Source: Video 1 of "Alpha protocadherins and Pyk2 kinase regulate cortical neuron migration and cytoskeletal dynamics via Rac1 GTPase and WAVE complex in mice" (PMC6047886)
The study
The authors use in utero electroporation of mouse embryos to alter protocadherin alpha (Pcdhα, a family of cell-surface adhesion proteins) and possible signalling partners in newborn cortical neurons, then examine the cells in fixed sections, living slices and primary culture.

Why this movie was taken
It is the live-imaging comparison of control and Pcdhα-knockdown neurons, described in the caption as multipolar neurons. Embryonic brains were electroporated at E15.5 with shRNA plasmids plus a GFP plasmid; 250 µm coronal slices were cut at E17.5, cultured and imaged by confocal microscopy (10-15 optical sections, 3 µm steps). White signal is taken to be GFP in electroporated cells. Left panel: control (scrambled) shRNA. Right panel: Pcdhα shRNA, targeting the constant region shared by all family members. One frame per 15 min, played at 7 frames/s; the printed clock runs from 00:00 to 12:00, read as hours:minutes. Scale bar 50 µm. The orientation of the slices is not labelled.

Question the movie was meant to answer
How do the labelled neurons move and what shapes do they take over time in each condition, and do the two conditions differ?

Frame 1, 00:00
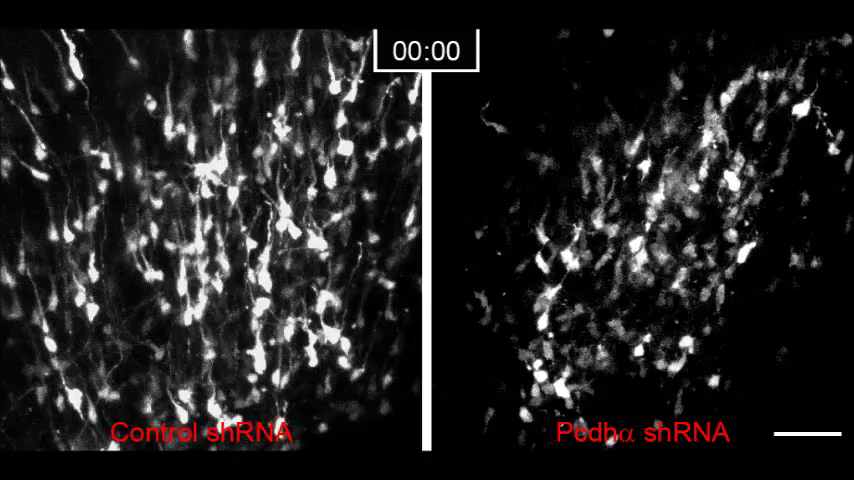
These are newborn excitatory neurons of the mouse cortex, labelled near their birth at E15.5 and now about two days old. Normally such cells leave the ventricular zone, pause as multipolar cells extending and retracting several neurites, then let one neurite dominate as the leading process. The resulting bipolar neuron climbs along radial glial fibres, its nucleus following in steps, toward the cortical plate. Each stage depends on actin and microtubule remodelling coupled to adhesion. Pcdhα proteins sit at the cell surface, and in other work their shared cytoplasmic region binds the kinases Pyk2 and FAK and the actin-regulating WAVE complex. The experiment asks whether neurons depleted of Pcdhα can still choose a shape and move.

The two populations already differ. Many control neurons are polarised, with spindle or teardrop somata and long, roughly parallel processes, probably along the radial axis with the pial side toward the top; a few somata are still branched or irregular. The knockdown neurons crowd together as rounded or irregular cells, with few long processes and weaker common alignment. This suggests a delayed multipolar-to-bipolar transition, but a different region or depth of slice, or dimmer GFP hiding thin neurites, could contribute. Movement cannot yet be judged.

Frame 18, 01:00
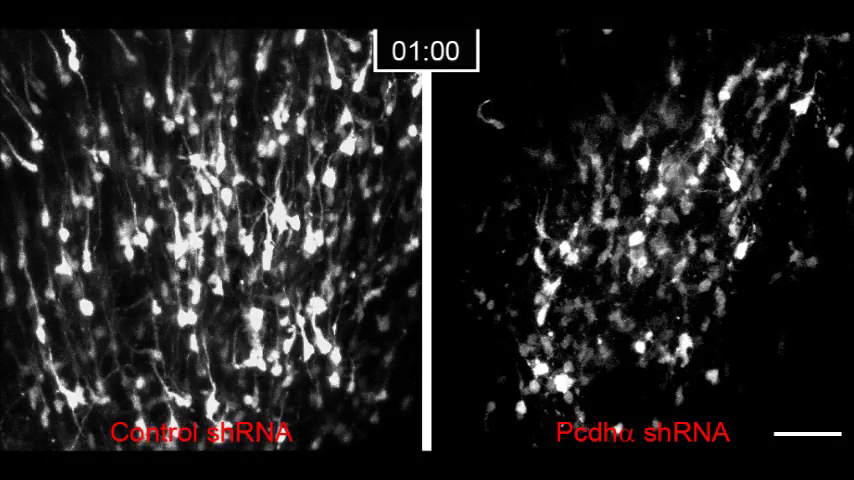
Some control neurons are now climbing by locomotion, the soma being pulled up behind a leading process. Near the centre, one bipolar neuron's soma rises roughly 15-20 µm while the tip of its process stays almost in place, so the process shortens. To its left, a neighbouring pair climbs about 25 µm. Nearby somata barely shift, so this is cell movement rather than drift of the slice. In other migrating neurons, dynein pulling on microtubules and actomyosin contraction behind the nucleus drive such steps; probably the same happens here. Not every control cell moves: the branched cells in the middle hold position while reshaping their processes.

The knockdown neurons remain active but make little headway. Most bright somata stay put, while the branched cell at the upper right changes outline and puts up a thin ascending process. The beaded process beside it thins and breaks up at 00:45, yet its beads are plain again at 01:00, so it is neither lost nor stable. Below, another bright cell begins to send out a long thin neurite. This fits neurite remodelling without productive translocation, though one hour is short and the regions may differ.

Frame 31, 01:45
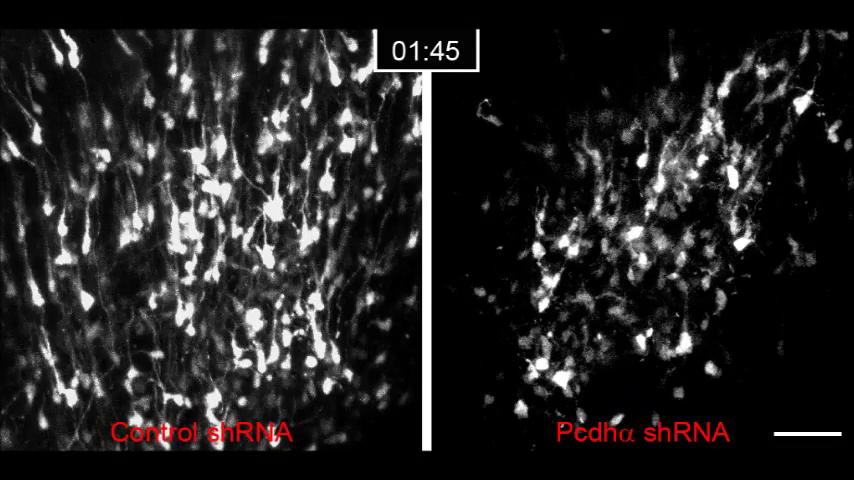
The control population shows both migratory states at once. Bipolar neurons keep climbing in the direction of their leading processes: one near the left margin advances roughly 25 µm, mostly in the first half hour, and its neighbour climbs obliquely along its own process. Such uneven advance fits stepwise nuclear translocation, though the nucleus itself is not labelled.

The large branched neuron near the centre instead holds position and samples its surroundings. It puts out a short protrusion on one side that is lost again within about 15 minutes, while its other neurites are reshaped. Just above it, a small cell's ascending process roughly doubles in visible length as its soma barely moves, probably a neurite becoming dominant before locomotion, unless more of it simply entered the imaged depth.

The knockdown neurons still remodel thin processes around the bright cells, and one near the top shows a clearer upward process. Yet most somata shift only a few micrometres, so depletion seems to spare protrusion more than net advance.

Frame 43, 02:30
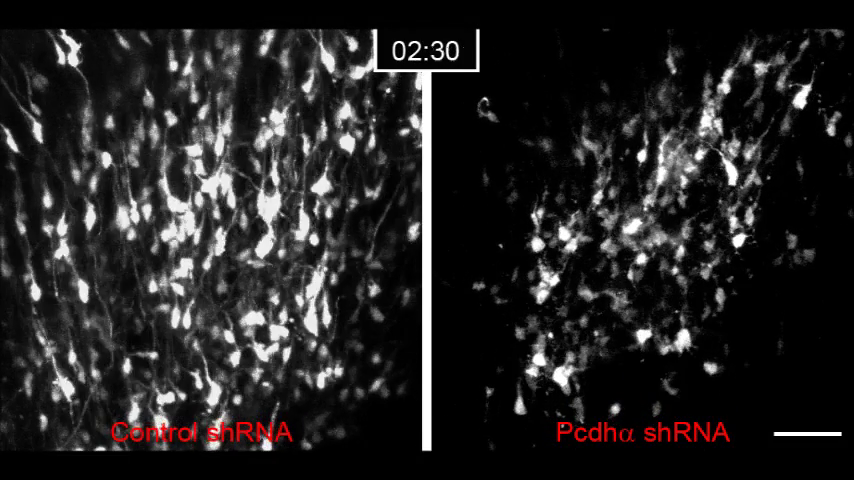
The control neurons keep migrating in uneven steps, with different cells at different stages. In the left part of the control slice, one bipolar soma climbs about 20 µm, mostly in the first half hour, while several neighbours rise only a few micrometres. Just below the large branched neuron, another soma rises about 10 µm and stalls as the thin process above it becomes short and thick. This fits cytoplasm and nucleus being drawn into a leading process, though the overlapping cells make it hard to say where that process ends. The branched neuron itself still reshapes its neurites and makes little headway.

Pcdhα-depleted neurons can still build polarity, at least in some cells. One upper-right soma now shows a long, arching process, and the bright cell beyond it has changed from branched to more spindle-like. Yet both somata shift by only about 5 µm, and most others by less. Extension of a process is therefore not sufficient for prompt translocation here; probably its stabilisation or adhesion, or its coupling to the soma, is impaired.

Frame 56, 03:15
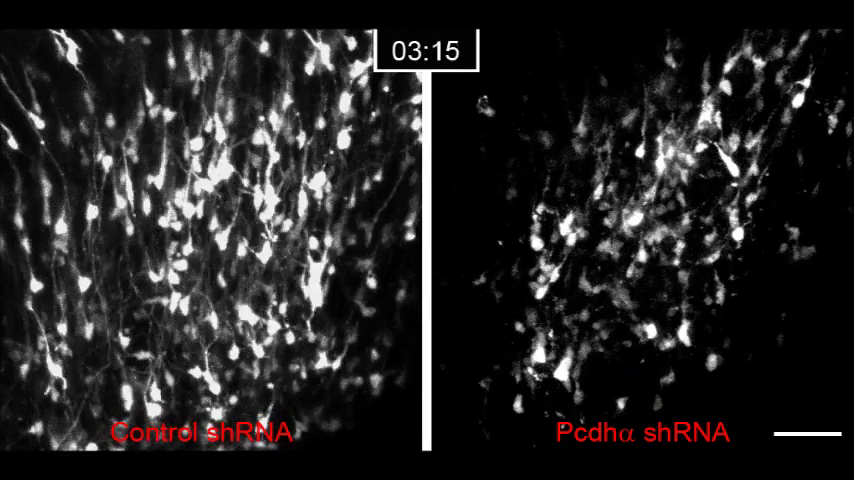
The control neurons continue stepwise locomotion. In the middle of the slice, one cell keeps its curved soma below a thick ascending process until 03:00. By 03:15 an elongated body lies in that process, roughly 20 µm higher, which fits a soma squeezing into its leading process, though crowding makes its identity uncertain. A neighbouring pair below climbs more evenly, about 10 µm. Farther down, a neuron's leading process now appears forked while its soma advances only slightly. The soma below the large branched neuron did not follow through: it slips back a few micrometres as its process thins and short side branches sprout, so the earlier idea of its being drawn into that process is not supported.

The Pcdhα-depleted neurons still form processes: one lower cell becomes tapered beneath a thin ascending neurite, and the upper-right cell keeps its arching process while its soma barely moves. The uppermost bright cell prepares a step: from 03:00 a swelling lies ahead of its soma, joined by a thin neck. In other cortical neurons such a dilation forms just before the nucleus moves into it (PMC5532600), though a second cell could look alike. Several lower somata shift upward together by about 3-5 µm, as do small specks outside the cluster, so tissue shift probably explains most of that.

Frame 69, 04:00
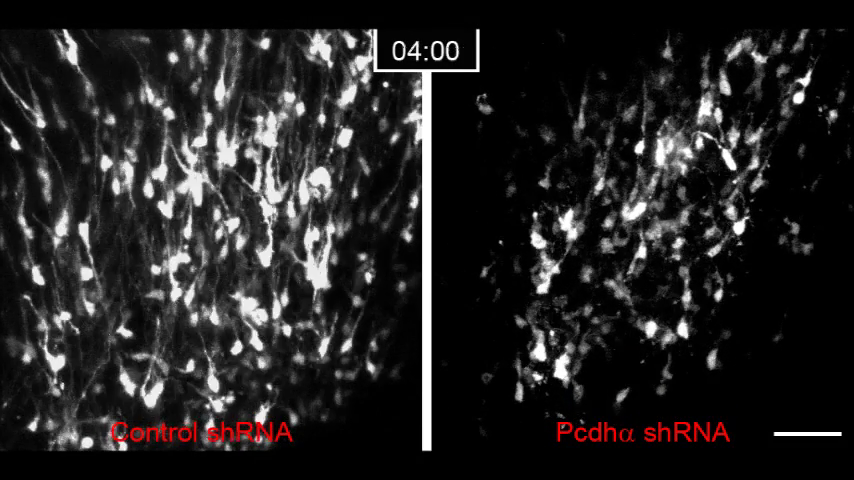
The control neurons keep combining climbing with branch sampling, and one reverses. In the left part of the slice, an isolated bipolar soma slides back about 15 µm toward the deeper tissue, mostly after 03:45, along a process that had become visible below it. A locomoting neuron can thus lose ground, perhaps when traction ahead of it fails. In the middle, a branched soma moves obliquely by roughly 10-15 µm while a thin process stays stretched out below it, so a cell with several neurites can also translocate. Nearby, by 04:00, a star-shaped profile puts out a process toward the deeper tissue, though overlapping cells may contribute. Near the lower right, what looked like one branched cell separates into two tapered neurons, which rise about 11 and 16 µm, each behind its own ascending process. The soma that slipped back earlier stays put beneath a knobbly process.

The Pcdhα-depleted neurons remodel with little advance. The upper-right cell's arching process grows thicker and clearer without drawing the soma along, and the uppermost cell's soma still sits behind its swelling. The tapered lower cell keeps its ascending neurite yet hardly moves, so neurite instability alone does not explain the poor advance; coupling of process to soma is another candidate.

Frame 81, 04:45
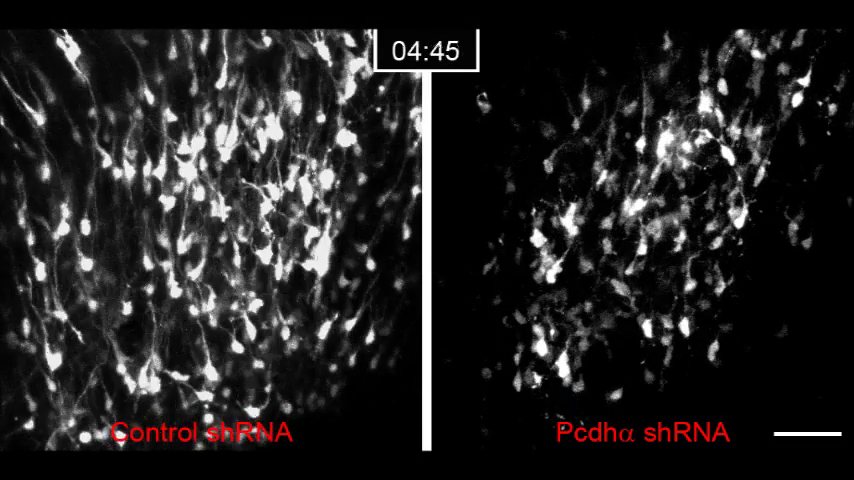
The control neurons span the whole range from rapid locomotion to pausing. In the middle of the slice, a spindle-shaped neuron climbs roughly 25-30 µm, mostly after 04:15, and several bipolar neighbours rise about 10 µm; a nearby soma with its own process barely moves. Near the deeper edge, two neurons become elongated across the common axis, and one shifts sideways by about 7 µm, so some control cells explore tangentially.

The stalled soma beneath the knobbly process stays put as that process becomes thin and beaded and the soma grows a more branched outline, probably dismantling one leading process before choosing another. The star-shaped profile now resolves into several compact somata, so cell overlap contributed to its apparent branches.

The Pcdhα-depleted neurons still make thin, curved neurites, including one rising above a lower cell. The arching process persists, yet most somata shift by under 5 µm. Nearly five hours in, poor advance with continuing protrusion looks sustained rather than a brief pause, although regional differences remain possible.

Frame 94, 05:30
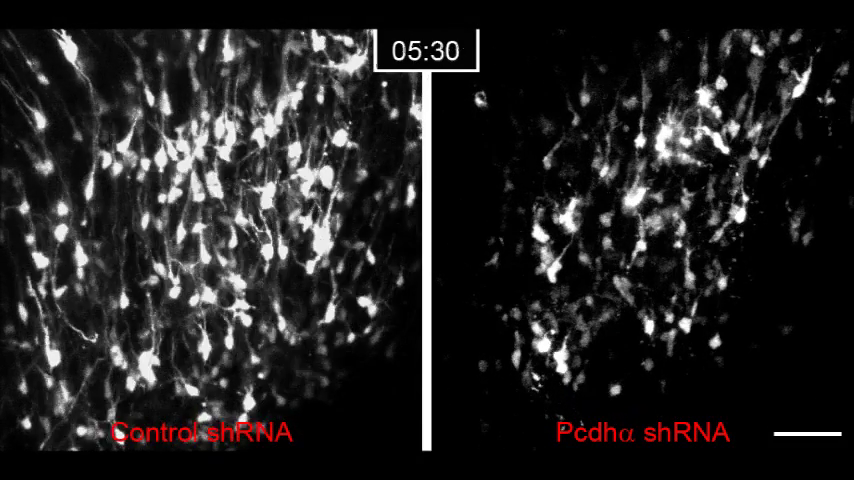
The control neurons show clear somal steps. In the left part of the slice, the neuron that had slid back rests until 05:00, then its soma jumps about 22 µm in 15 minutes behind an ascending process, leaving a thin tail at its old position; the reversal was therefore temporary. Near the deeper edge, a teardrop soma first stretches into a thickened leading process, then lies about 20 µm higher by 05:30, mostly in the last 15 minutes. Dynein pulling and rear actomyosin contraction probably drive such steps. Nearby, a compact cell becomes star-shaped while barely advancing. The stalled soma rounds up beneath two ascending processes, so earlier dismantling of its leading process now looks less likely than branching; its neighbour climbs roughly 14 µm.

Pcdhα depletion does not abolish the step itself. In the uppermost bright cell, the soma closes the neck and enters the swelling ahead of it at 05:15, advancing about 8 µm and becoming strongly bipolar. In other cortical neurons the nucleus likewise moves into such a dilation (PMC5532600); here the swelling had waited about two hours. The arching process elsewhere becomes shorter and thicker, while most somata barely move. Delayed translocation fits better than a complete block.

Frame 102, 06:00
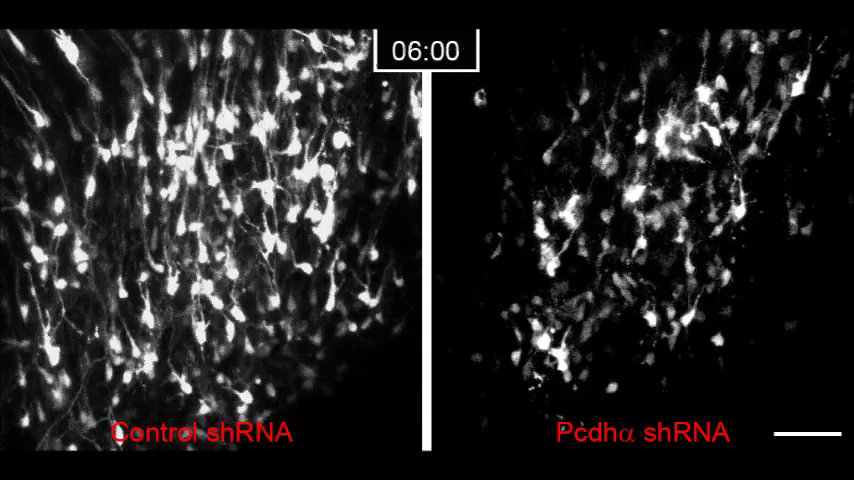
The control neurons alternate fast nuclear steps with renewed branching. Near the deeper edge, a bright neuron appears to climb out of a cluster by about 30 µm, faster in the first 15 minutes. In the second, its soma closes on a process whose tip stays nearly fixed, as expected when a leading process anchors and the cell body is pulled toward it.

The stalled soma below the large branched neuron rises about 7 µm, mostly after 05:45, beneath its persisting processes, so branching had not committed it to staying put. At the slice's lower right, a rounded cell instead puts out diverging neurites with little advance. The star-shaped cell noted at 05:30 separates into compact somata, so overlap probably exaggerated its neurites.

The Pcdhα-depleted neurons keep thin processes, including a beaded one rising from the bright cell that lies below the arching-process cell. The uppermost bipolar cell becomes more compact but does not extend its earlier advance; most somata move under 5 µm. Shape change here is still not converted into sustained translocation.

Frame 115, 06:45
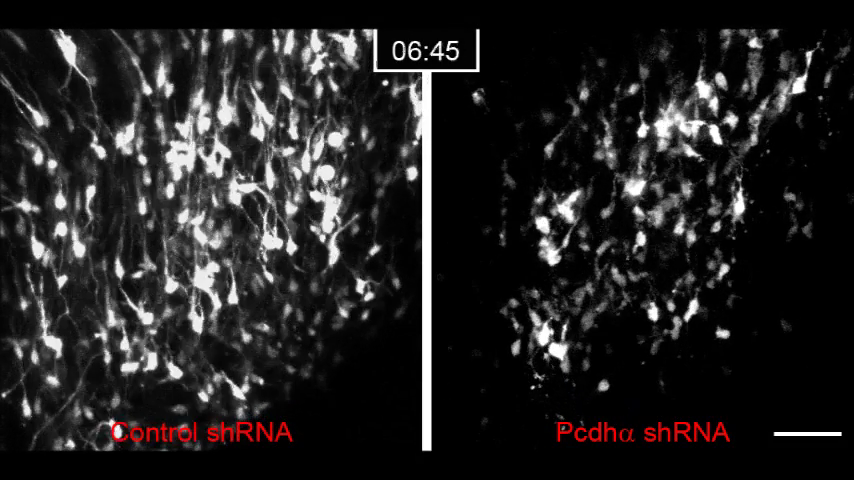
The large branched control neuron, which had mostly sampled its surroundings while staying put, now commits to a direction. By 06:30 it extends a sideways process tipped with fine branches. Over the next 15 minutes its soma moves about 18 µm along this process, leaving a thick trailing process behind. Multipolar neurons can therefore make fast, step-like translocations across the radial axis, probably by pulling the soma into whichever neurite has gained traction.

Radial migration continues around it. Toward the right edge of the slice, a teardrop neuron becomes spindle-shaped and climbs roughly 35 µm, fastest at first. Another soma apparently rises about 18 µm after 06:30, leaving a thin tail, although close neighbours make its identity uncertain. The stalled soma below the branched neuron does not extend its earlier advance.

The Pcdhα-depleted neurons show no comparable steps. The arching-process cell and a lower tapered cell rise by under 5 µm, much of it shared with the surrounding tissue. The uppermost bipolar cell's soma stays in place, but by 06:30 a new swelling has formed farther along its leading process, again separated from the soma by a thin neck. This cell can apparently start another migration cycle, with the soma waiting behind.

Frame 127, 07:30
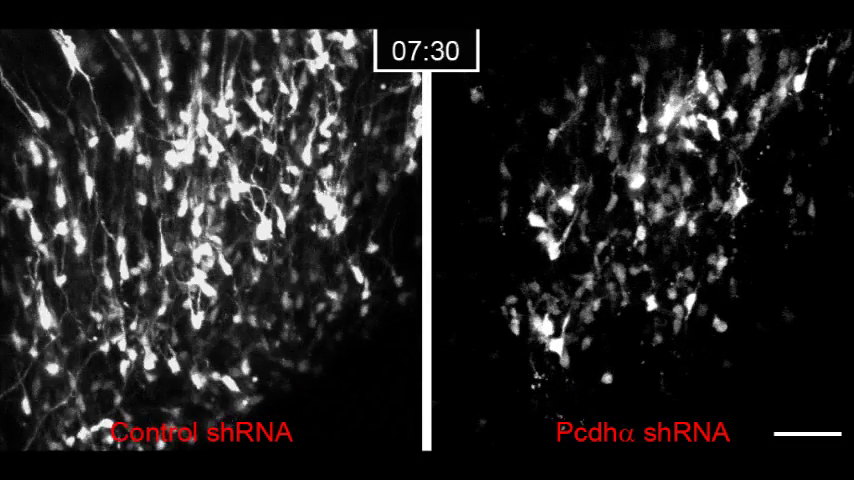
The control neurons keep migrating radially, each at its own pace. In the lower left-centre, one neuron swings from an oblique to an upright leading process and climbs roughly 35-40 µm. A neighbour becomes teardrop-shaped beneath a long ascending process and rises about 20 µm, mostly in the first 15 minutes, as expected for a nuclear step followed by a pause. The large branched neuron does not extend its sideways jump; it sprouts fine branches around the soma, probably sampling again. The soma below it climbs about 10 µm by 07:15 and then pauses, so its stalls are rests between steps.

Two round control cells that had stayed fixed for hours disappear in turn: the upper one by 07:00, the lower one by 07:30, when only a smaller, dimmer body remains. The lower had rounded up from an irregular cell around 04:15. Rounding, immobility and loss suggest dying cells, though leaving the imaged depth is possible.

Among Pcdhα-depleted neurons, the bright right-hand cell beneath the beaded process changes from spindle-shaped to star-shaped, suggesting unstable polarity. Several others show clearer ascending neurites, yet most somata shift by under 5 µm, so protrusion still outpaces translocation.

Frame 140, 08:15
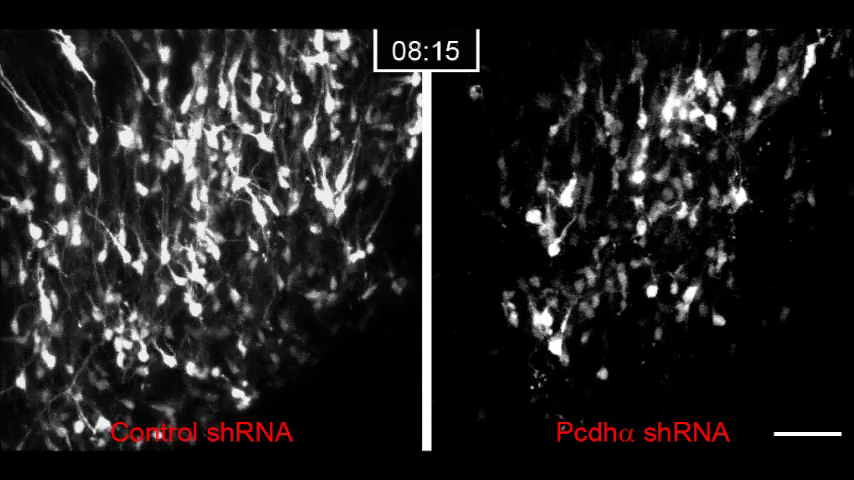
The control neurons keep alternating between multipolar sampling and locomotion. The soma below the large branched neuron, which had advanced in steps with rests, changes from rounded to spindle-shaped between 07:45 and 08:00 and moves about 10 µm obliquely, leaving a short tail. Its processes stay ahead of it, as expected if they hold traction while the soma is drawn forward. The branched neuron itself stays put.

Toward the right edge, a compact cluster shows several long ascending processes by 07:45. By 08:15 a spindle-shaped body lies in one of them, probably a neuron starting to climb out. Some processes may have come into the imaged depth rather than grown.

Among the Pcdhα-depleted neurons, the uppermost bipolar cell completes a second migration cycle: its soma elongates, fills the swelling that lay ahead of it and ends about 17 µm higher, roughly 10 µm of this between 07:45 and 08:00. That is as fast as many control steps, so the slow part was the wait of more than an hour behind the swelling. Two lower somata rise 8-10 µm, partly with the surrounding tissue, but the star-shaped and tapered cells barely move. The translocation machinery still works in at least one cell, though GFP does not show how strongly each is depleted.

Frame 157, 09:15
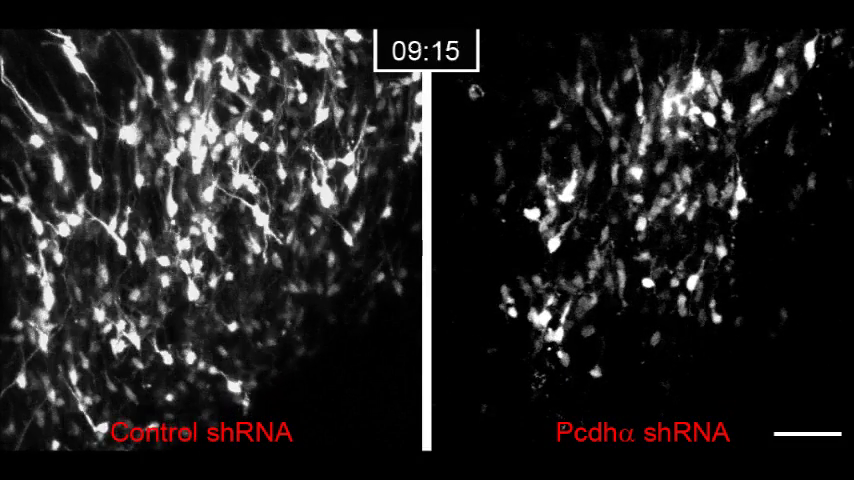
The control neurons again convert ascending processes into locomotion. In the middle of the slice, a teardrop-shaped neuron climbs about 35 µm along its long process. It moves slowly at first, then covers roughly half the distance after 09:00, as in a nuclear step drawn into an anchored process. In the cluster toward the right edge, the spindle-shaped body rises only about 10 µm while a thick side branch appears by 08:45, so a climbing neuron can branch again. An oblique neuron beside the large branched cell stays almost in place but extends forked, fine branches from its deeper end, probably exploring before another move.

Among the Pcdhα-depleted neurons, the star-shaped right-hand cell becomes spindle-shaped again beneath a clear ascending process, so its loss of polarity was reversible, yet its soma barely advances. The uppermost cell shortens after its earlier step and rises only slightly. Several lower somata, including the tapered one, climb about 6-10 µm, so depletion leaves slow movement possible; some shared drift could contribute.

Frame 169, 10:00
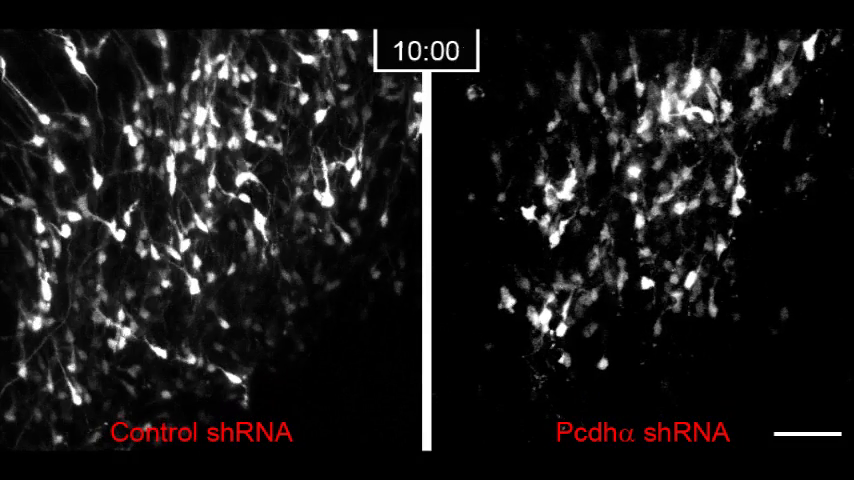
The control neurons still pass through the spindle shape that goes with a nuclear step. In the middle of the slice, a teardrop soma narrows by 09:45 and rises roughly 15-20 µm into its ascending process by 10:00, probably squeezed forward by actomyosin at the rear. A tapered neighbour below climbs about 10 µm. Another teardrop cell farther down stays almost fixed while its leading process turns from upright to oblique, so it is reorienting before any move. The oblique neuron now shows a second compact body within its upper process while its own soma stays put; the earlier reading of one long cell may therefore have merged two. The control signal dims after 09:30, so the loss of its fine branches need not be retraction.

Among the Pcdhα-depleted neurons, a cell in the bright upper cluster shows a curved sideways process, and two cells at the deeper edge rise about 7-8 µm. Most others barely advance, so movement remains slow rather than abolished.

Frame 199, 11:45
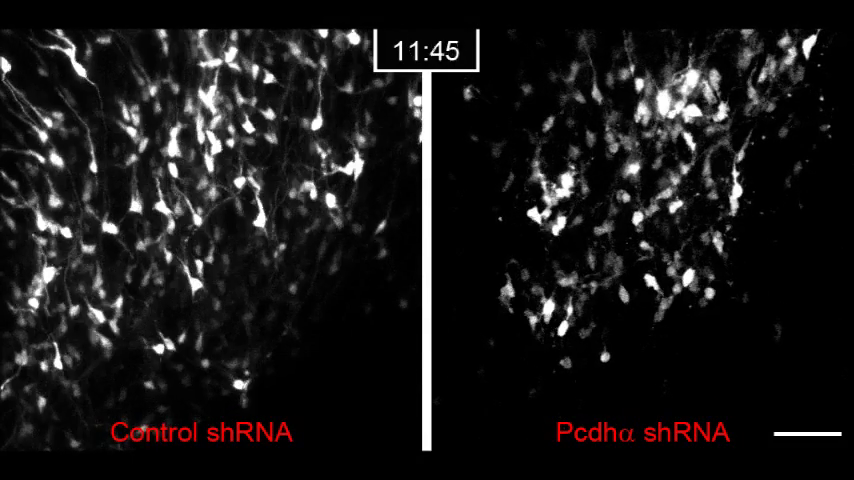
The control neurons are still switching between resting, reorienting and climbing. Near the deeper edge on the left, a teardrop neuron rises roughly 25-30 µm behind its upright leading process, mostly by 11:00, then slows, as expected when somal steps are separated by rests. The teardrop cell that was reorienting stays fixed the whole time, and its leading process forks, so choosing a direction can outlast a pause of more than an hour. Its oblique neighbour again shows fine branches from 10:15 to 10:45, supporting dimming rather than retraction at 10:00. It then becomes a teardrop beneath one strong ascending process without advancing, probably consolidating a leading process. At the deeper edge, a compact neuron moves obliquely by about 20 µm toward a neighbour.

Among the Pcdhα-depleted neurons, the curved sideways process in the upper cluster is no longer distinct. A few lower somata rise 6-10 µm, but the beaded right-hand cell stays in place despite its polarity. Depletion still looks like slowed translocation, with shape remodelling preserved.

